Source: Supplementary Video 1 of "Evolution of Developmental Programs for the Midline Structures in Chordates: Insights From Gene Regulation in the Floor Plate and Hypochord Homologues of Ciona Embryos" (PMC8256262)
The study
The authors compare gene expression and gene regulation in midline tissues of Ciona intestinalis type A (Ciona robusta) embryos, including the floor plate, the notochord and the endodermal strand (a tail midline structure just ventral to the notochord), and use live imaging to ask about developmental roles.

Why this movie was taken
To follow labelled cells from the late tailbud embryo to the larva. Fertilized eggs were electroporated with pax2/5/8.a > kaede, used to drive Kaede in trunk mesenchyme; it also labels cells of the central nervous system. Kaede was converted from green to red with 405-nm light (10 hpf in the text, 12 hpf in the figure legend). Red is converted Kaede; green is Kaede made after conversion. The grey body outline is probably transmitted light (not stated). Single panel; confocal stacks (1-µm z-steps) every 15 min for 12.5 h at 18°C, about 12 to 24.5 hpf, in methylcellulose seawater. No clock or scale bar is printed. Part of a second embryo is visible at first.

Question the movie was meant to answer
Where are the labelled trunk mesenchyme cells over time, and do their positions change as the larva develops?

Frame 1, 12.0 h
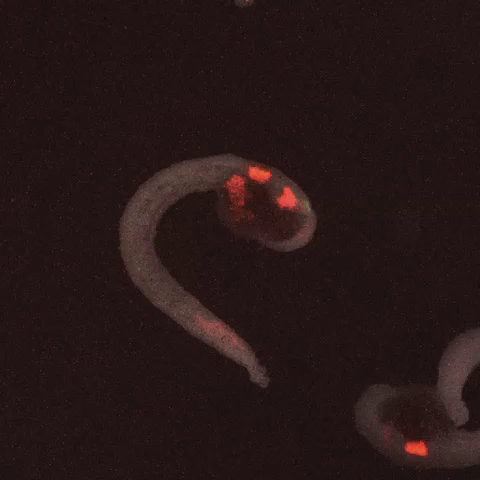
This Ciona embryo is a late tailbud with a compact trunk and a long, ventrally curled tail, so its dorsal side lies along the outer curve. The dorsal trunk holds the developing brain and, behind it, the neck and motor ganglion. Mesenchyme flanks the endoderm in the posterior trunk. From other work, much of this mesenchyme stays undifferentiated in the larva and later supplies blood, tunic and other adult cells. The pax2/5/8.a driver makes Kaede in some of these cells, and the violet pulse has marked the existing protein. Converted Kaede is stable, so it can show whether mesenchyme stays put or disperses as the larva forms, while unconverted Kaede reports later synthesis.

At present the labelled cells are still grouped. Two bright dorsal clusters are probably neural, one toward the front of the trunk and one nearer the neck. A weaker, grainy group extends ventrally near the trunk–tail junction, where mesenchyme is expected. Faint label in the posterior tail could be off-target expression; its tissue is unclear. Nearly all the Kaede is converted, with only a trace of unconverted protein beside the anterior cluster, so conversion was efficient or little has been made since. The neighbouring embryo has fewer labelled patches, probably because electroporated plasmid is inherited mosaically.

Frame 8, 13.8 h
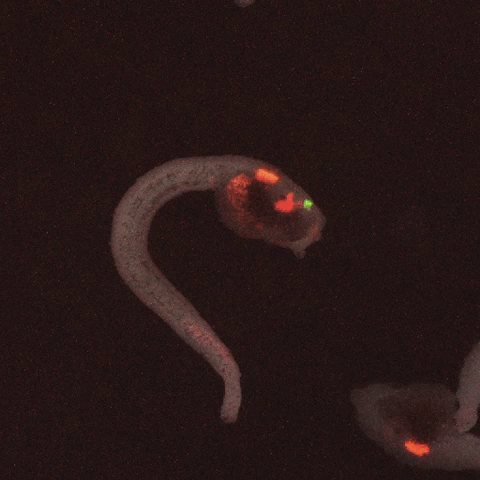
The mesenchyme is beginning to loosen. The grainy patch near the trunk–tail junction has broadened, and faint labelled specks now extend farther along the ventral trunk, although most of the label remains posterior. Migration could explain this, but so could stretching of the trunk, or new Kaede making faint cells visible.

Synthesis is now clearly regional. A compact spot at the anterior dorsal surface, just ahead of the anterior neural cluster, brightens with almost purely unconverted Kaede, most strongly from about 13 h. These cells probably switched the driver on around or after the pulse; their identity is uncertain. The neck-side cluster gains a mixed signal, so its cells probably keep expressing, whereas the anterior neural cluster stays almost entirely converted.

Meanwhile the tail lengthens and its end straightens, probably driven largely by notochord cell elongation, as known in Ciona. A small anteroventral protrusion appears by 13 h, probably a developing adhesive palp.

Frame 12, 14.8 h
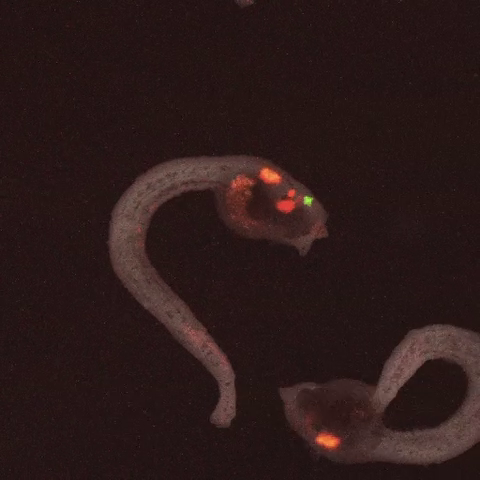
The anterior neural cluster is resolving into two groups: its dorsal projection has thinned until a small, separate spot sits above the larger mass. Both hold almost only converted Kaede, so they inherited old protein and have made little since. Brain cells shifting apart as the sensory vesicle takes shape could explain this, as could loss of signal in a thin connection. The cells ahead of them remain dominated by new Kaede, while the neck-side cluster, now rounder, gains more unconverted protein, supporting continued expression there.

The mesenchyme shows no clear forward advance. Its label stays posterior and ventral, but looks fainter and more granular, with a slightly more mixed signal, suggesting looser cells and some fresh synthesis.

At the front, a second pointed protrusion sharpens beside the first, consistent with palps growing out from the anterior epidermis. The neighbouring embryo shifts and turns; at 15-min sampling, drift and tail twitching cannot be separated.

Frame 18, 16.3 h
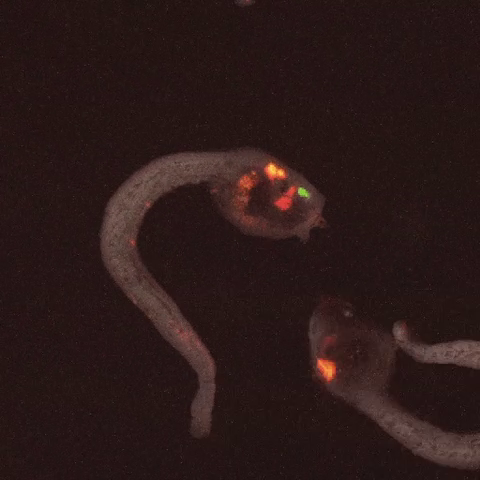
The neck-side neural cells are still making Kaede: their cluster shifts further toward a mixed signal and, by 16.3 h, breaks into distinct lobes, probably as individual cells or small groups separate. The anterior neural group stays almost wholly converted, but its small dorsal spot now nearly rejoins the main mass, so the earlier split was not a lasting separation. The cells ahead of it hold a nearly steady amount of new Kaede, so their early burst of synthesis has levelled off, with production roughly matching loss.

The mesenchyme is becoming patchier rather than advancing. Brighter clumps, with at most a slightly more mixed signal, stand out in the posterior trunk, while the ventral label thins to scattered specks. This fits loosening, although uneven expression could also create the clumps.

Along the ventral side of the tail, specks that were barely visible at 14.8 h sharpen into two converted spots by 15.1 h and then stay the same distance apart. These could be endodermal strand cells or mesenchyme cells that reached the tail earlier. A third converted speck appears from 15.8 h at the ventral trunk–tail junction. The tail tip extends and straightens. The neighbour reorients abruptly between 16.1 and 16.3 h, probably through tail muscle twitching, though passive movement remains possible.

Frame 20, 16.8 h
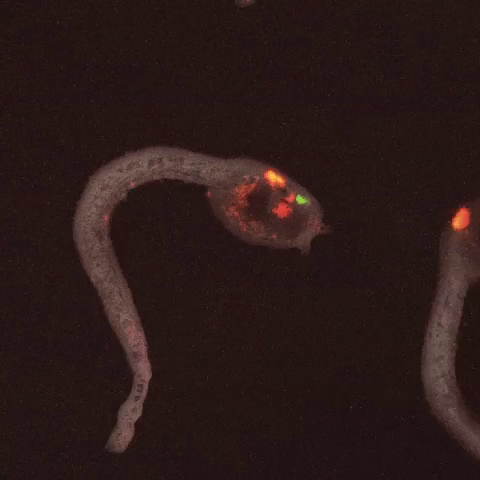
The mesenchyme is dispersing further: the posterior clumps at 16.3 h break into separate specks, first along the ventral trunk and then across the posterior trunk by 16.8 h. This fits cells loosening and starting to move individually, although slight rotation could also spread their projected positions. The main population still stays behind the neural clusters. Its signal remains mostly converted Kaede with no further shift, so fresh synthesis there is modest at most. The lone speck at the ventral trunk–tail junction persists, now right at the edge where trunk meets tail.

The neck-side lobes also look merged again, so they were not a lasting separation. The anterior neural group remains converted and becomes more lobed.

At 16.6 h the neighbour turns to show its own anterior spot of unconverted Kaede. Matching late expression in two embryos suggests a regional property of the driver rather than a mosaic accident.

The tail opens its curve, and darker blocks appear along its axis, in the proximal part and most clearly near the tip, possibly notochord cells or lumen pockets between them. The neighbour's large reorientation probably reflects muscle activity, though drift remains possible.

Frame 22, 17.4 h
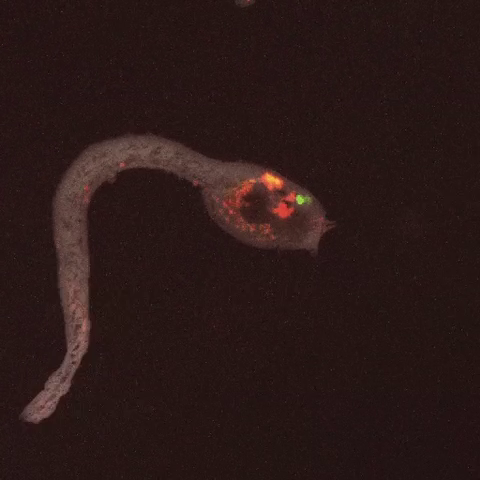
The mesenchyme is spreading around the unlabelled central trunk, probably endoderm, without advancing as a group. By 17.4 h its specks form a broken arc from the neck side, round the posterior trunk, to the ventral side. The ventral specks gather into brighter clumps from 17.1 h, but their front edge still lies below the anterior neural group, so local rearrangement or slight rotation explains this better than forward migration. Near the neck, a few weak specks contain new Kaede, probably from modest late synthesis.

The most anterior late-expressing cells resolve into a brighter posterior part and a dimmer anterior part by 17.1 h, still visible at 17.4 h. Two cells or small groups may be separating, or a neighbour may have begun expressing.

The tail opens its curve further while its two ventral labelled spots keep their spacing, so those cells are carried with the tail, not migrating along it; a fainter spot joins the more distal one from 17.1 h. The junction speck now lies on the tail side of the junction, but its distance to the tail spots changes little, so the unfolding tail base probably uncovers it. Dark blocks line up more clearly along the distal axis, fitting notochord cells or lumen pockets. The neighbour has left the field by 17.1 h, by swimming or drift. In Ciona at 18°C, hatching and irregular tail movements begin at about 17.5 h (PMC7578030), so both embryos are changing posture at the expected stage.

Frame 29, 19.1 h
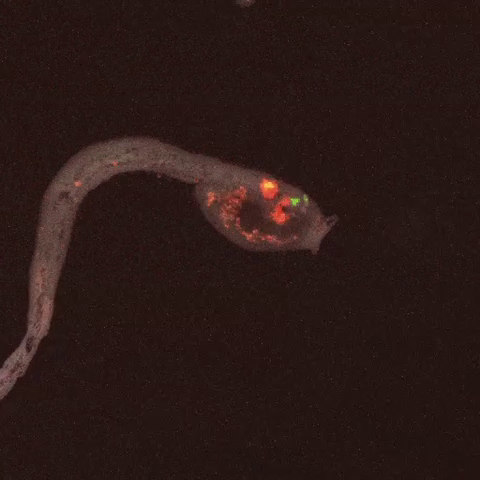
The trunk mesenchyme now spreads forward along the ventral wall, as well as around the central trunk. Its ventral clumps still sit below the anterior neural group at 18.1 h, but by 18.6 h they form a thin band, and by 19.1 h its faint leading specks lie ahead of that group. This strengthens the case for forward movement of some cells over my earlier preference for local rearrangement, although trunk reshaping or slight rotation could contribute. Other cells collect near the trunk–tail junction, so the population is dispersing rather than advancing together.

The neck-side cells compact into a rounder cluster whose remaining new Kaede sits toward its middle; overall its share of new Kaede has slipped back since about 16.6 h, so synthesis there has probably slowed. The late-expressing anterior cells now form two clearly separate spots, and the converted neural group curves around an unlabelled space, possibly sensory vesicle lumen.

In the distal tail, dark pockets become longer and more continuous, consistent with notochord lumen pockets enlarging and joining. Two ventral tail spots keep their spacing, and the speck at the trunk–tail junction keeps its distance from them, again arguing against independent migration.

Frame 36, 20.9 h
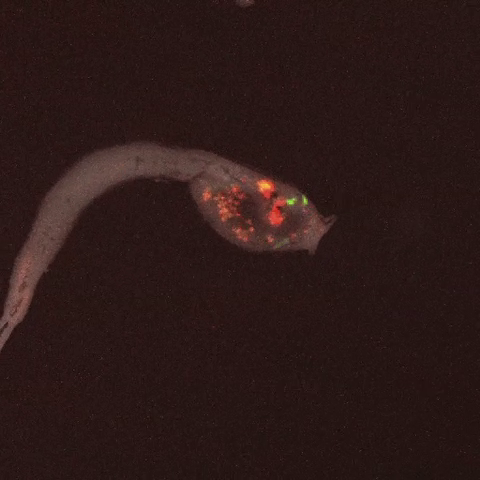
The mesenchyme is breaking up into individual cells or small clumps, and a few now lie well forward. The thin ventral band at 19.1 h resolves into separated rounded specks by 20.9 h. From about 19.4 h, isolated converted specks also appear near the front of the trunk, behind the palps, supporting dispersal of a minority. Most cells stay posterior, where their signal turns slightly more mixed, probably from modest late synthesis.

An elongated patch of unconverted Kaede appears along the anterior ventral wall from about 20.2 h. It holds little old protein, so it is more likely new expression, perhaps epidermal, than an arriving mesenchyme cell. The two anterior late-expressing spots move farther apart, and only the more anterior one clearly enlarges, so its cells are still building up Kaede while their neighbour holds steady.

Dark spots beside the converted neural cells could be developing otolith and ocellus pigment, an alternative to lumen.

The tail opens further. Its ventral spots fade together with the proximal dark pockets, so the tail probably tilted out of the imaged plane, rather than its labelled cells migrating away or dying.

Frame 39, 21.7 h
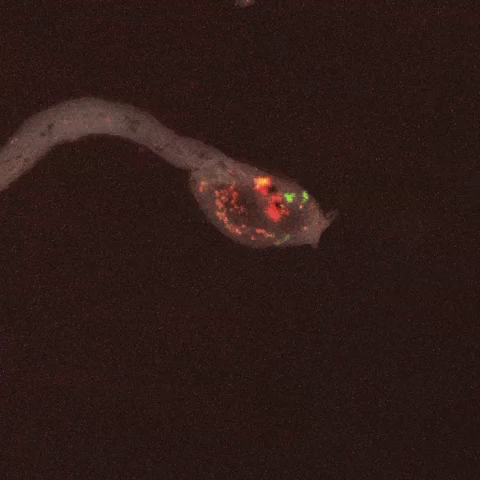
The mesenchyme is lining the trunk's inner margin as separate cells. The posterior group opens into a beaded arc around the unlabelled, probably endodermal, core, and the ventral clump at 20.9 h spreads by 21.2 h into a string of mostly converted specks along the ventral wall. By 21.7 h this string reaches the patch of unconverted Kaede, which holds its place, as expected of a fixed cell such as epidermis. A few converted specks now lie beside the most anterior late-expressing spot, higher than those behind the palps before. Their old Kaede fits arriving mesenchyme, though slight rotation could also reveal them.

The dark spots by the converted neural cells persist through every time point, which modestly favours otolith and ocellus pigment over lumen.

The tail keeps opening, most between 21.2 and 21.7 h. Proximal dark pockets and faint converted spots reappear together, supporting my earlier view that tilt had hidden them.

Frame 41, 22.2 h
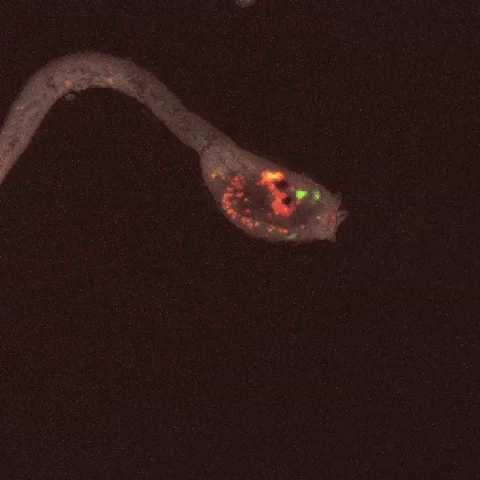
The larva's sensory organs and adhesive front are becoming more distinct, while its mesenchyme mostly holds the positions it has reached. The two dark spots beside the converted neural cells grow rounder and sharper by 22.2 h, strengthening the case for otolith and ocellus pigment. The neck-side and anterior neural labels, separate until 21.9 h, now join into one continuous band behind these spots. Three pointed protrusions show on a blunter front, matching Ciona's three palps. The trunk turned as the neural landmarks shifted, so it may have exposed one palp and brought the two neural groups into line.

The mesenchyme still forms a beaded posterior arc and ventral string, with a few specks with mixed or converted signal just behind the palps. The converted specks beside the most anterior late-expressing spot have gone, and the ventral patch of new Kaede shortens at the margin. The same turn could explain both, so my earlier reading of those specks as arriving cells is now weaker.

The tail bend tightens instead of opening, probably through posture or muscle activity. Its two converted spots sharpen and shift ventrally but keep their spacing, consistent with tail roll, not migration. The tail base between the trunk and the nearer spot also looks longer, as expected if it had been tilted or tucked against the trunk.

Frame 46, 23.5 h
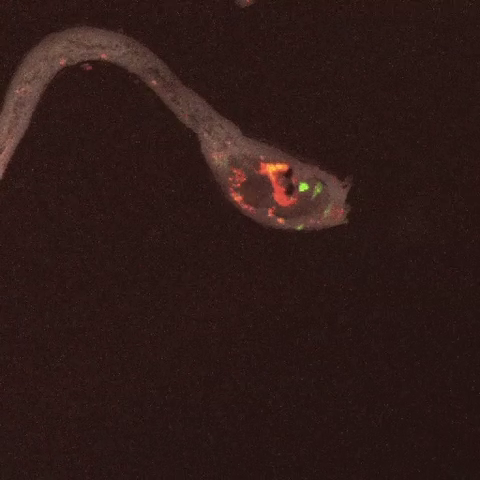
At least one labelled cell now seems to be entering the tail. A speck of converted Kaede appears at the ventral trunk–tail junction at 22.5 h, then lies successively farther along the tail, slowing after 23.0 h; by 23.5 h it has roughly halved its distance to the nearer of the two older tail spots. Those spots keep their spacing and, from 22.5 h, their position across the tail, so neither bending nor tail roll explains the advance well. A mesenchyme cell migrating out of the trunk is therefore plausible, but the first step covers about a fifth of a trunk length between two images, so its identity is not certain, and loose material on the tail surface could mimic it. A fainter speck lies behind it from 23.2 h.

Most mesenchyme remains in the trunk, where its posterior arc frames an increasingly distinct, unlabelled round core, probably endoderm. The ventral string is patchier by 23.5 h, without further net advance.

The more anterior late-expressing spot elongates, and a thin streak of new Kaede appears between it and the palps from about 22.5 h. These could be sensory neurons or epidermal cells changing shape. A weak patch of new Kaede also shows in the posterior trunk near the tail base, among or over the mesenchyme. The converted neural cells still cup the two dark, probably pigmented, spots.

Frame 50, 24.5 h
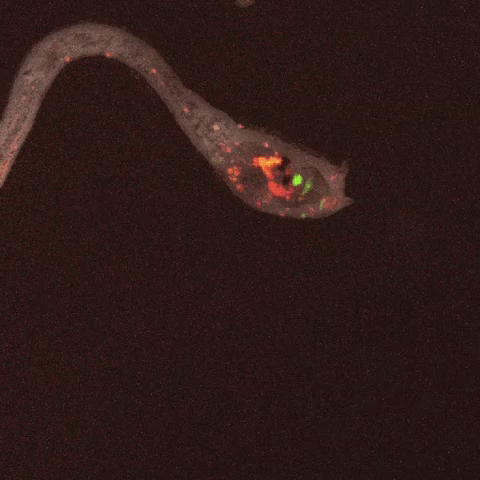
The larva ends the movie with its mesenchyme widely dispersed, and the view of it changes abruptly. Between 23.7 and 24.2 h the ventral string fades, the posterior arc shrinks to a clump and the round core dims, while converted specks appear across the neck and dorsal trunk. Trunk roll is not a good explanation, because the neck cluster, the converted neural cells, the dark spots and the nearest late-expressing cells keep almost the same arrangement. A change in the depth imaged, which would bring surface cells into view, or a real rearrangement remains possible. The trunk–tail outline also smooths as the posterior trunk and tail base widen. In Ciona, the posterior trunk epidermis moves backward before tail regression (PMC7578030), so this might be an early metamorphic change, though nothing here shows that the larva has attached.

The leading tail speck creeps closer to the two older tail spots until about 24.0 h, then nearly holds its place. By 24.5 h it heads a line of several specks reaching back to the trunk, but they are too far apart in time and too irregular to track as individual cells. This still suggests mesenchyme entering the tail, without proving it.

The converted neural cells keep cupping the dark pigment-like spots, and the anterior late-expressing cells stay separate, inside a dark contour that now outlines the anterior trunk interior. That favours internal tissue over epidermis for them. Most mesenchyme has changed position within the trunk, with a minority reaching the front. The visible part of the tail shows no shortening, but its tip lies outside the field.

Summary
In this Ciona embryo, the trunk mesenchyme changes from a compact posterior group into scattered cells as the larva forms. Converted Kaede keeps earlier-expressing cells visible, while new Kaede reports later synthesis. At 12.0 h the mesenchyme lies near the trunk–tail junction, behind two probably neural clusters. It loosens from about 13.8 h, breaks into specks by 16.8 h and spreads along the ventral wall between 18.1 and 19.1 h. By 21.7 h it forms a beaded arc around the unlabelled, probably endodermal, core, continued by a ventral string. Its Kaede stays mostly converted, with only a slight gain of new protein.

Neural expression differs by region. The anterior group keeps mostly converted Kaede. The neck-side group adds new protein until about 16.6 h, after which its share slips back. Cells farther forward contain almost only new Kaede, which builds up from about 13 h, levels off from about 14 h and rises again after about 21 h. Meanwhile the palps emerge, the tail lengthens and its curl opens around the usual time of hatching, and dark spots, probably otolith and ocellus pigment, sharpen beside the converted neural cells. Dark axial pockets in the tail fit notochord lumen formation. The visible tail does not shorten by 24.5 h, although its tip has left the field.

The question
The movie answers this partly. Labelled mesenchyme clearly changes distribution: it is grouped posteriorly at 12.0 h, patchy at 16.3 h, a forward-reaching ventral band at 19.1 h and separate specks at 21.7 h. Most stays in the trunk, with a minority probably reaching the front. Between 22.5 and 24.0 h, a converted speck lies progressively farther along the tail, suggesting that some mesenchyme enters it. Active migration is not proven, because trunk reshaping, turning and 15-min sampling prevent reliable tracking of individual cells. The changed pattern from 24.0 h is not explained by simple trunk roll, because the neural landmarks barely move; a change in imaged depth or real rearrangement remains possible. Only one embryo was followed throughout.

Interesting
First, the anterior cells that gain almost only new Kaede may have switched the driver on late. The neighbour's similar spot at 16.6 h supports a regional property, and I am fairly confident of late synthesis but not of cell identity. Later photoconversion pulses, native pax2/5/8.a transcript staining and neural or epidermal markers would test this.

Second, specks beyond the trunk–tail junction from 22.5 h could be mesenchyme entering the tail. The leading speck more than halves its distance to the older tail spots and then almost stops, while those spots hold their spacing and position across the tail, so roll is an unlikely cause. My confidence is moderate, because the first step is large and loose surface material is visible nearby. Converting only a few trunk cells, then imaging every 1–2 min with a tail-tissue reporter, would distinguish migration from surface material.

Third, two ventral tail spots become distinct at 15.1 h and keep their spacing to the end, so they are fixed in the tail while trunk mesenchyme disperses. I am fairly sure they do not migrate after that, but unsure what they are: they could be endodermal strand cells, or mesenchyme that arrived earlier and stopped, as the late speck seems to. A third speck sits at the trunk–tail junction from 15.8 to about 19.7 h without advancing. An endodermal strand reporter and optical cross-sections could identify them.

